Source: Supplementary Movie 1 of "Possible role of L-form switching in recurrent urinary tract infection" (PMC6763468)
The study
The authors examine urine from older patients with recurrent urinary tract infection and ask how bacteria isolated from it respond to antibiotics that target the cell wall, in culture, in urine and in zebrafish larvae. They are interested in bacteria that lack a cell wall (L-forms).

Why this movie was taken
It follows a patient isolate, E. coli strain ST782, under 0.4 mg/ml phosphomycin, an antibiotic that interferes with cell-wall precursor synthesis. The cells are on a thin pad of osmoprotective L-form medium (brain heart infusion with 0.5 M sucrose, 8 mM MgSO4 and 0.2 or 0.5% agarose) at 30 °C. A companion movie uses medium without osmoprotection. This is a single greyscale panel; it looks like phase contrast (cells dark on a grey background), though the imaging mode is not stated for this movie. There is no fluorescent marker. The file has 75 frames; no clock or scale bar is visible in the first and last frames, and the frame interval is not stated.

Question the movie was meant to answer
What happens to the shape, growth, division and integrity of the bacteria over time in phosphomycin when the medium is osmoprotective?

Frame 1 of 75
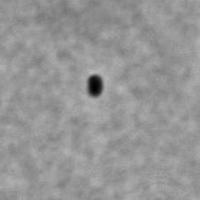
A single E. coli cell begins the movie as a short, compact rod with its wall apparently still holding its shape. Its sides are nearly parallel, its poles are rounded, and it is about one and a half times as long as wide. It is uniformly dark, as expected in phase contrast for an intact cell packed with protein and nucleic acid, and no constriction, bulge or bleb is visible.

In E. coli generally, a thin peptidoglycan mesh between the inner and outer membranes bears turgor. Growth requires new precursors, inserted along the sides by the MreB-guided machinery and at midcell by the FtsZ-guided division machinery. Phosphomycin enters through sugar-phosphate transporters and inactivates MurA, the first committed enzyme of precursor synthesis. Hydrolases keep cutting the existing mesh, so a growing cell should weaken its wall, and in ordinary medium it would probably burst. Here sucrose lowers the osmotic difference across the membrane, and magnesium helps stabilise the envelope.

The experiment therefore asks whether the cell can lose its rod shape yet survive, grow and even proliferate as an L-form. The drug has not visibly deformed it yet, probably because the wall made earlier still suffices; one frame cannot show whether it is growing.

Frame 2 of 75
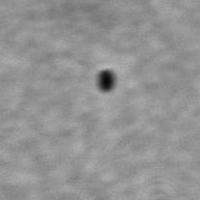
The cell remains intact and has not measurably elongated, so wall loss is not yet evident. Its body is still dense and dark, its pole-to-pole length is almost the same, and there is no bleb, constriction or sudden paling of the kind leakage of cytoplasm would cause.

The cell does look slightly broader and more oval, with softer flanks. Early widening would fit a wall that hydrolases are thinning while MurA inhibition cuts the precursor supply, because the sidewall carries about twice the hoop stress of the lengthwise direction. However, the edges have also blurred, so slight defocus or tilting of the cell could produce the same outline, and one interval cannot separate these. The whole cell has also shifted position, probably through settling or drift of the soft pad rather than swimming. Real swelling should persist and grow in later frames.

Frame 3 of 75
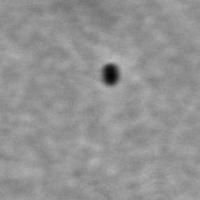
The cell is still holding a walled, short-rod shape, and phosphomycin has not yet produced a deformation that lasts. Its flanks have drawn in slightly and sharpened while its length is nearly unchanged, so the broadening I raised at frame 2 has not persisted and was more likely defocus or tilt than swelling from a thinning sidewall.

The body remains evenly dense, with no bleb, constriction or paling, so the envelope is still retaining the cytoplasm. Any lengthening is within the blur of the edges, so growth is not yet shown. The cell may be adjusting to the sucrose medium, or growing too slowly to register over two intervals. Either would delay visible damage, because MurA inhibition stops new precursor supply but leaves the existing mesh in place, and that mesh weakens mainly as growth and hydrolases open it.

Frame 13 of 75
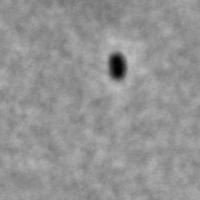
The cell is now growing along its long axis while keeping its width. It lengthens gradually by roughly a quarter while its diameter hardly changes, so it looks more clearly like a rod. A steady increase over many frames favours real growth, though settling flatter on the pad could add to the apparent length. This replaces my earlier uncertainty about whether the cell was growing.

Constant width suggests that the sidewall still bears load and that MreB-guided elongation probably still shapes it. Under phosphomycin, that insertion may be using precursors made before the block, or MurA may be only partly inhibited. Alternatively, hydrolases may be loosening the old mesh so that it stretches with little new material. Either way, growth without adequate supply should spread the wall thinner and create weak spots.

The cytoplasm remains dense, with no clear bulge, constriction or leakage, so neither an L-form transition nor division is visible yet.

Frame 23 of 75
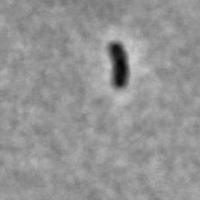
The cell is now elongating strongly as a rod, about 80% longer than at frame 13. It lengthens throughout the interval, faster than before, and settling flatter cannot easily explain so sustained an increase. Its width falls by roughly a tenth, so the sidewall is still confining the cell. Cylindrical insertion therefore probably continues, which points to incomplete MurA inhibition or remaining precursors; stretching of the old mesh alone is less likely to account for this much extension.

The cell also becomes curved from about frame 18 to 20, and by frame 23 it has a shallow bend nearer one pole. One flank may be extending faster where hydrolases have opened the mesh more than synthesis can repair it. Alternatively, adhesion to the pad may buckle a healthy growing rod.

The bend has a slight indentation on its inner side only, so it is not convincing evidence of division. The cytoplasm remains dense, and no bleb or L-form conversion is visible.

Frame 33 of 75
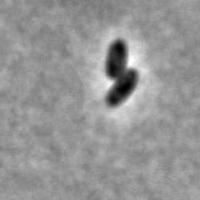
The cell has now divided into two daughters, so septal wall synthesis is still working under phosphomycin. A waist appears on both flanks by frame 25, deepens to a narrow neck by frame 28, and separates two rounded poles by about frame 30. The inner indentation I doubted at frame 23 was therefore probably the early division site. In E. coli, FtsZ-guided constriction needs new septal peptidoglycan, so this favours incomplete MurA inhibition or remaining precursors over simple stretching of old wall.

Once their shared link loosens, the daughters pivot and their new poles slide past each other, probably because continued elongation pushes them together on the pad.

Both daughters keep growing as rods and broaden by similar amounts from about frame 28, roughly a tenth to a fifth, so any sidewall yielding is shared rather than confined to one. They differ in contrast instead: the upper daughter becomes paler in its middle while the lower one stays dense. That could be early dilution of the cytoplasm, but tilt or focus would also do it. Both stay intact, with no bleb or L-form yet.

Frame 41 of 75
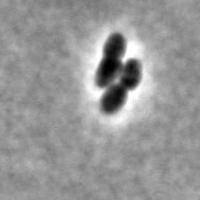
Both daughters are entering a second round of division, so the population is still multiplying as walled cells in phosphomycin. The lower cell lengthens, broadens at one end by frame 37, notches at frame 38 and is pinched to a narrow neck by frame 40. By frame 41 its two halves touch only at a corner and have pivoted apart. The upper cell lengthens in parallel and shows a waist by frame 40, but its halves remain broadly joined. This round takes about 10 frames after the first separation at frame 30, so growth has accelerated past the initial lag. Repeated midcell constriction suggests FtsZ-guided septation still receives precursors, making leftover pre-drug stock a weaker explanation than incomplete MurA inhibition or resistance.

The new cells are stubbier. The lowest one is becoming slightly wider than its parent's free end was, possibly from mild sidewall weakening, while its sister beside it is not. The upper cell's pale middle vanished by frame 36, so it was more likely tilt or focus than damage. No L-form is visible.

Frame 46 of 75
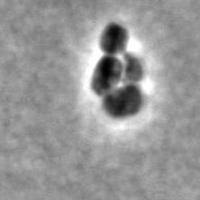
The bacteria are now losing control of their shape, so phosphomycin's effect on the wall is finally visible. The lowest cell changes first: it rounds at frame 42, pushes out one flank at frame 43 and keeps swelling sideways into a broad, bean-like body by frame 46. The outward push is sustained and on one side, which suggests that the sidewall gave way at a weak spot, where hydrolases probably opened the mesh faster than inhibited MurA could supply repair. Meanwhile the upper pair finishes separating by about frame 44, so septation already under way could still be completed. Its inner cell then swells on one flank, with a paler margin.

The small side cell pales steadily, perhaps through dilution or leakage of cytoplasm, though tilt or focus could contribute. No cell has burst, consistent with osmotic support. The resistance I raised at frame 41 now looks less likely; delayed precursor shortage fits better. These look like early wall-deficient forms, but complete wall loss is not shown.

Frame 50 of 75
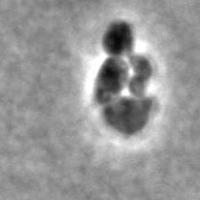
The cells are now shifting from local swelling to loss of rod shape, consistent with L-form conversion, and they are still enlarging without bursting. The side cell pushes out a tiny pale bud at its lower end at frame 47, which grows steadily into a lobe nearly as large as the remaining body by frame 50. A bud that starts small and fills gradually looks like membrane and cytoplasm squeezing through a wall gap, rather than midcell division. It also makes simple tilt a weaker explanation for this cell's earlier paling.

The lowest cell expands quickly from frame 48, becoming angular, then broad and paler. Growth plus water uptake would dilute its contents, though flattening could contribute; its corners may reflect wall remnants or pressure from neighbours. The inner cell's dense cytoplasm sits back from a pale margin, perhaps an enlarged periplasm, and its lower end becomes patchy. The top cell only widens and stays dense, so wall failure is unequal among sisters.

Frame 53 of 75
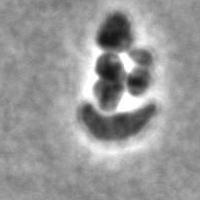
The cells are now changing shape as soft, deformable bodies, which strengthens the case for L-form conversion. The lowest cell spreads sideways from frame 52 and becomes a smooth crescent cupping its neighbour's end by frame 53. Its angles disappear, so lasting wall remnants look a weaker explanation for them than pressure from neighbours. A crescent rather than a sphere suggests low turgor and surplus membrane; in other L-forms, excess membrane synthesis drives such deformation and irregular scission.

The side cell's bud rounds up and darkens while the original body shrinks and pales, as if cytoplasm moves through their junction into the bud. By frame 53 only a narrow junction joins them, though full separation is not shown. The inner cell notches on its outer flank at frame 52 and becomes two-lobed by frame 53, through either blebbing or residual FtsZ constriction.

The top cell, which had only widened, now swells unevenly into a pear shape, so wall failure has probably reached it too. None has burst.

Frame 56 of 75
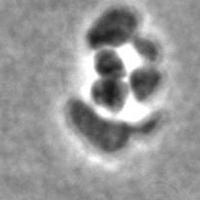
The wall-deficient cells are now dividing by irregular scission, the L-form-like behaviour I only anticipated at frame 53. The crescent cell stays smooth through frame 55, then within one frame most of its volume gathers in a broad lobe, leaving a small tail on a thin neck. So abrupt and unequal a pinch, away from midcell, fits surplus membrane collapsing into separate lobes better than an FtsZ-guided septum, though the tail is still attached.

The inner cell divides differently. Its second flank notches by frame 55, and the dense cytoplasm that ran through the waist is interrupted by frame 56, leaving similar halves. Residual FtsZ constriction therefore becomes likelier than blebbing.

The side cell's bud pulls clear of its parent body and enlarges into an angular form. The parent body persists and darkens slightly, so my idea that it was draining into the bud now looks weaker. The top cell swells quickly into a broad, paler oval, consistent with growth plus water uptake. None has burst.

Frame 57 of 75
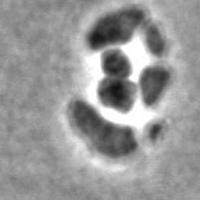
The crescent cell completes its irregular scission, shedding its tail as a separate small body and leaving a blunt, angular end where the neck was. Separation within about two frames of the neck appearing, with such unequal products, supports membrane-driven scission over septation. The fragment contracts into a compact dense core with a paler rim, perhaps cytoplasm pulled back inside a larger envelope, though defocus could contribute. Whether it inherited a chromosome and can grow is not visible.

The top cell changes from a broad oval to a longer, narrower, bent body without obviously gaining area. Its broadening at frame 56 was therefore at least partly reversible deformation, and water uptake is a weaker explanation than I gave it. It now behaves like the softened crescent cell.

The inner cell's waist tightens on both flanks, but its halves still touch. The side bud lengthens into a wedge, and its parent body is longer and fuller, further evidence against draining. None has burst.

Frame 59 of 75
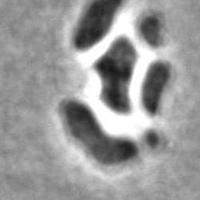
The inner cell's apparent division reverses, showing that its waist was not a finished septum. At frame 57 two lobes met at a tight neck, but by frame 58 dense material spans a broad connection, and it still does at frame 59. My case for FtsZ constriction at frame 56 is therefore weaker: a soft envelope without rigid septal wall could pinch and reopen. In other E. coli L-forms made with this drug, Z rings assemble but fail to constrict while wall synthesis is blocked (PMC11589767). Overlap of two separated lobes could also produce the dark band, and fusion cannot be excluded. The upper part draws into a point on one flank and pales toward its end, while the lower part narrows.

The other cells remain deformable too. The crescent cell tapers at frame 58, then bends into an elbow with a dense, blunt end, and the side bud narrows from a wedge to a curved rod. Rod-like outlines here need not mean wall recovery. Growth also continues without shape control: the inner, crescent and bud bodies each cover roughly a fifth to a third more area in these two frames, although flattening may add to this. The top cell extends out of view, so its growth cannot be judged. The shed fragment rounds up and seems slightly larger, and none of the visible bodies bursts.

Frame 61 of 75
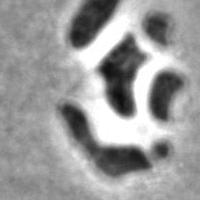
The softened cells keep remodelling, and the crescent cell is starting another uneven pinch. Its elbow narrows at frame 60 and tightens by frame 61 into a neck between a thin arm and a broad, pointed lobe. This resembles the onset of its earlier tail scission and fits surplus membrane gathering into lobes, but dense cytoplasm still crosses the neck, and the inner cell has shown that such waists can reopen.

The inner cell's waist also stays open: its lower part narrows into a dense finger continuous with the upper part, which spreads into several points. These points lie toward gaps between neighbours, so crowding may guide them. Crowding is a poorer explanation for the side bud, which widens and curls with its hollow flank facing open pad; low turgor with excess envelope fits that better.

The shed fragment is now at least half as large again as when it broke away at frame 57, and its total darkness has risen too. That favours slow growth, so even a small product may carry what it needs to make new material, though focus could contribute. No visible body bursts.

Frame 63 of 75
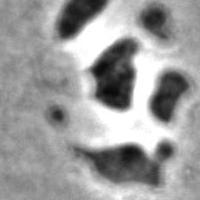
The crescent cell sheds a second small body, so irregular scission is now recurring in the same wall-deficient cell. Its arm thins along its whole length at frame 62. By frame 63 the tip is a separate round body with a dense core and paler rim, much like the first fragment, while the main body keeps only a tapering point. The break came near the tip rather than at the elbow neck I had flagged, so most of the arm's cytoplasm probably flowed back into the main lobe, which broadens. A thin, soft membrane tube can become unstable and pinch without a septum, which may be happening here.

The inner cell's lower finger widens until its waist is gone, so that division attempt has plainly failed for now. The side cell's parent body rounds up, leaving a narrow tail, while the bud gains a shallow waist; neither has split. The first fragment shows no clear growth, and no visible body bursts.

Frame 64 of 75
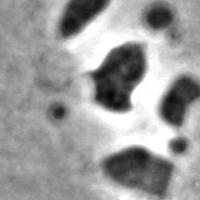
The wall-deficient cells are pulling thin extensions back into compact bodies, which suggests that membrane tension and cytoplasmic flow now shape them more than a wall does. The crescent cell loses its tapering point within one interval and becomes a blunt, angular body. Since its tip was shed just before, the remaining stub probably recoiled and returned its cytoplasm.

The side cell's parent body does much the same, becoming almost a smooth sphere, the lowest-area shape for its volume. Its tail no longer connects visibly, and only a tiny, faint speck remains beside it. The tail may have pinched off with very little cytoplasm, so this is not clearly a viable division.

The inner cell's upper part bulges beside a new notch on the flank facing the side bud, while the bud's own waist deepens on its outer flank. Both stay broadly joined, and such waists have reopened before. The two fragments persist without clear growth, and no visible body bursts.

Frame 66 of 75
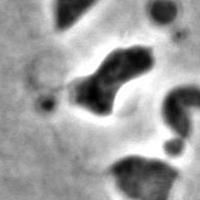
The inner cell turns its bulge into a long, bent arm by frame 66, so its soft envelope is still redistributing volume rather than dividing. The notch widens into a smooth curve while dense cytoplasm stays continuous, making scission there less likely for now. Its opposite flank shows a pale rim from frame 65, and on its notched flank a faint, translucent dome appears by frame 66. Both probably mark outer membrane lifting off the cytoplasm and widening the periplasm.

Beside the rimmed flank, a faint ring already hinted at earlier becomes clearer and appears joined to the cell's corner by a fine strand. It may be an outer-membrane vesicle with little cytoplasm, though a ghost or focus change is possible.

The side bud curls into a hook, so its waist was bending rather than a developing division. Its tip reaches the first fragment, the one the crescent cell shed at frame 57; contact does not show fusion. The second fragment, shed at frame 63, lies on the other side of the inner cell, near the ring, and stays round and dense. The speck beside the rounded parent body looks more distinct, with a tiny core and paler rim, supporting detachment of a small vesicle. No visible cell bursts.

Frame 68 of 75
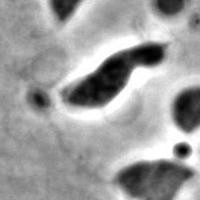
The side bud pulls its hooked extension back into its main body, so that hook was a reversible deformation of a soft cell and not a step toward scission. The bud is a filled teardrop with its tip on the first fragment by frame 67. By frame 68 it has rounded up and a clear gap separates the two, so their contact caused no visible fusion. Membrane tension probably drives the rounding once volume fills the hook. The fragment regains its dense core and paler rim, so its paleness at frame 66 may have been focus.

The inner cell lengthens as its lower corner flattens into a smooth flank, and its arm narrows beyond a sharpened shoulder, ending in a small point. Dense cytoplasm still spans the shoulder, so volume is redistributing within one cell. The translucent dome on its flank becomes broader.

The second fragment stretches from round to oval and is now about half as large again as when it was shed, which suggests growth, although swelling of its envelope could contribute. A faint strand runs from its neighbourhood to the crescent cell's tapered end, roughly along the line of the vanished arm, and may be envelope left behind by that scission. The faint ring persists without filling, which fits a vesicle or ghost with little cytoplasm. No visible body bursts.

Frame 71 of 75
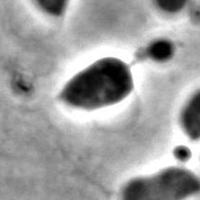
The inner cell now divides by uneven scission, so tube pinching is not confined to the crescent cell. Its arm narrows at the shoulder by frame 69 while the end stays dense. One frame later the tip is a small, dense sphere, with somewhat under a fifth of the cell's former area, and the main body has recoiled into a compact teardrop. The two together cover nearly the same area as before, so volume was partitioned rather than lost. The shoulder I read at frame 68 as volume redistribution was therefore a developing neck. Such rapid rounding on both sides fits membrane tension breaking a soft tube without a septum. A pale wedge and fine strand still run between them at frame 71, probably envelope emptied of cytoplasm, so full separation is not shown.

The second fragment, which had been enlarging, narrows to a dark sliver in a ragged, pale envelope and loses about a quarter of its darkness after frame 68. It may be leaking or collapsing, though rotation or local defocus could contribute. The first fragment stays round and compact.

The crescent cell becomes two-lobed with a shallow notch, but such waists have reopened before. No large cell bursts.

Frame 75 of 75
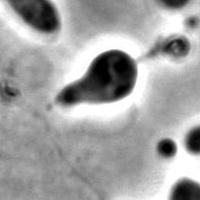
One of the wall-deficient products now lyses abruptly, so osmotic support does not save every small body. The inner cell's shed sphere stays dense through frame 73. By frame 74 it is a pale, patchy ring that persists, having lost about half of its darkness in one frame, most simply because its membrane ruptured and cytoplasm escaped. The second fragment also remains a ragged sliver and pales further, which makes collapse likelier than rotation or focus.

The inner cell's main body survives its neighbour's loss. It draws out a new arm from the opposite end and by frame 75 has a rounded bulb and a dense tip, resembling an early uneven pinch, though it stays continuous. The translucent dome along its flank persists, fitting a widened periplasm under lifted outer membrane. The crescent cell's notch deepens by frame 72, and by frame 73 its lobes stand well apart with no junction in view, so separation is likely but is not confirmed before they leave the field.

The first fragment, near those lobes, has the opposite fate. It stays smooth and round, fills in its pale rim and roughly doubles in area from frame 71 to 75, so it is probably growing.

Overall, phosphomycin-treated cells divide as rods, lose shape control, then multiply irregularly like L-forms, with some small products dying and at least one apparently growing.

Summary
*E. coli* normally holds its rod shape with a peptidoglycan mesh that is constantly cut and rebuilt. Phosphomycin blocks MurA and so starves rebuilding, while sucrose lowers the osmotic load on a weakened envelope. Times are frame numbers because the interval is unknown. The founder barely changed at first, elongated at near-constant width, and divided by about frame 30. Both daughters began a second division by frame 40, so wall synthesis evidently continued for a while. From frames 42 to 53, sisters successively swelled, budded and lost rod shape. From frame 56, soft cells changed shape reversibly and shed unequal pieces from thin necks (frames 57, 63 and 70–71), probably by membrane-driven scission. Some waists reopened (frames 58–63). Growth continued throughout. Large cells in view stayed dense, but one shed sphere lysed at frame 74, a second fragment probably collapsed after frame 68, and the first fragment kept enlarging. Survival after wall failure therefore seems to depend on the membrane, osmotic support and perhaps what each piece inherits.

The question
The movie answers most of this. Shape is clear: rods (frames 1–41) become irregular, deformable bodies (frames 46–75). Growth is clear: total cell area doubled about every 11–13 frames between frames 20 and 50, and the inner cell, fully in view, grew almost threefold between frames 53 and 69, a similar pace despite lost shape (flattening may add to the area). Division changes from midcell constriction (frames 25–44) to irregular shedding (frames 56–57, 63 and 70–71). Integrity is mostly kept, with lysis of one small product at frame 74. L-form-like proliferation is well supported, but complete wall loss is not shown. In the companion movie without osmoprotection, cells of the same strain also divided, swelled and budded, but the first lysed by its frame 16 and every one in view was a pale ghost by about frame 31. That contrast fits protection by the medium, though it is one lineage in each. There is no drug-free control, so the drug's causal role is not tested here.

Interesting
First, shape failure was delayed until after the second division began, then affected sisters within about ten frames (frames 42–53). Precursors or active MurA may have fallen below a shared threshold; a partial drug effect is also possible. The delay is clear, its cause uncertain. Fluorescent D-amino acid labelling and precursor measurements across doses could test this.

Second, the inner cell's broad waist reopened (frames 56–63), whereas thin arms pinched near their tips (frames 63 and 70). Tube geometry may decide scission without a septum. I am moderately sure of the pattern, though overlap could mimic reopening. In other *E. coli* treated with this drug, L-forms lacking FtsZ divided about as often as those with it, and Z rings formed but did not constrict (PMC11589767). Imaging FtsZ with a membrane dye in this isolate could test whether the same holds.

Third, small products had different fates: the sphere shed at frame 70 lysed, the fragment shed at frame 63 became ragged, and the one shed at frame 57 roughly doubled in area between frames 71 and 75. Size alone does not explain this, because the lysed sphere was the largest. Inheriting a chromosome, or an intact outer membrane, may matter; in other *E. coli* L-forms, disrupting the outer membrane causes lysis during deformation and division (PMC7991099). This is a guess from a few bodies; nucleoid and membrane reporters, followed for longer, could test it.

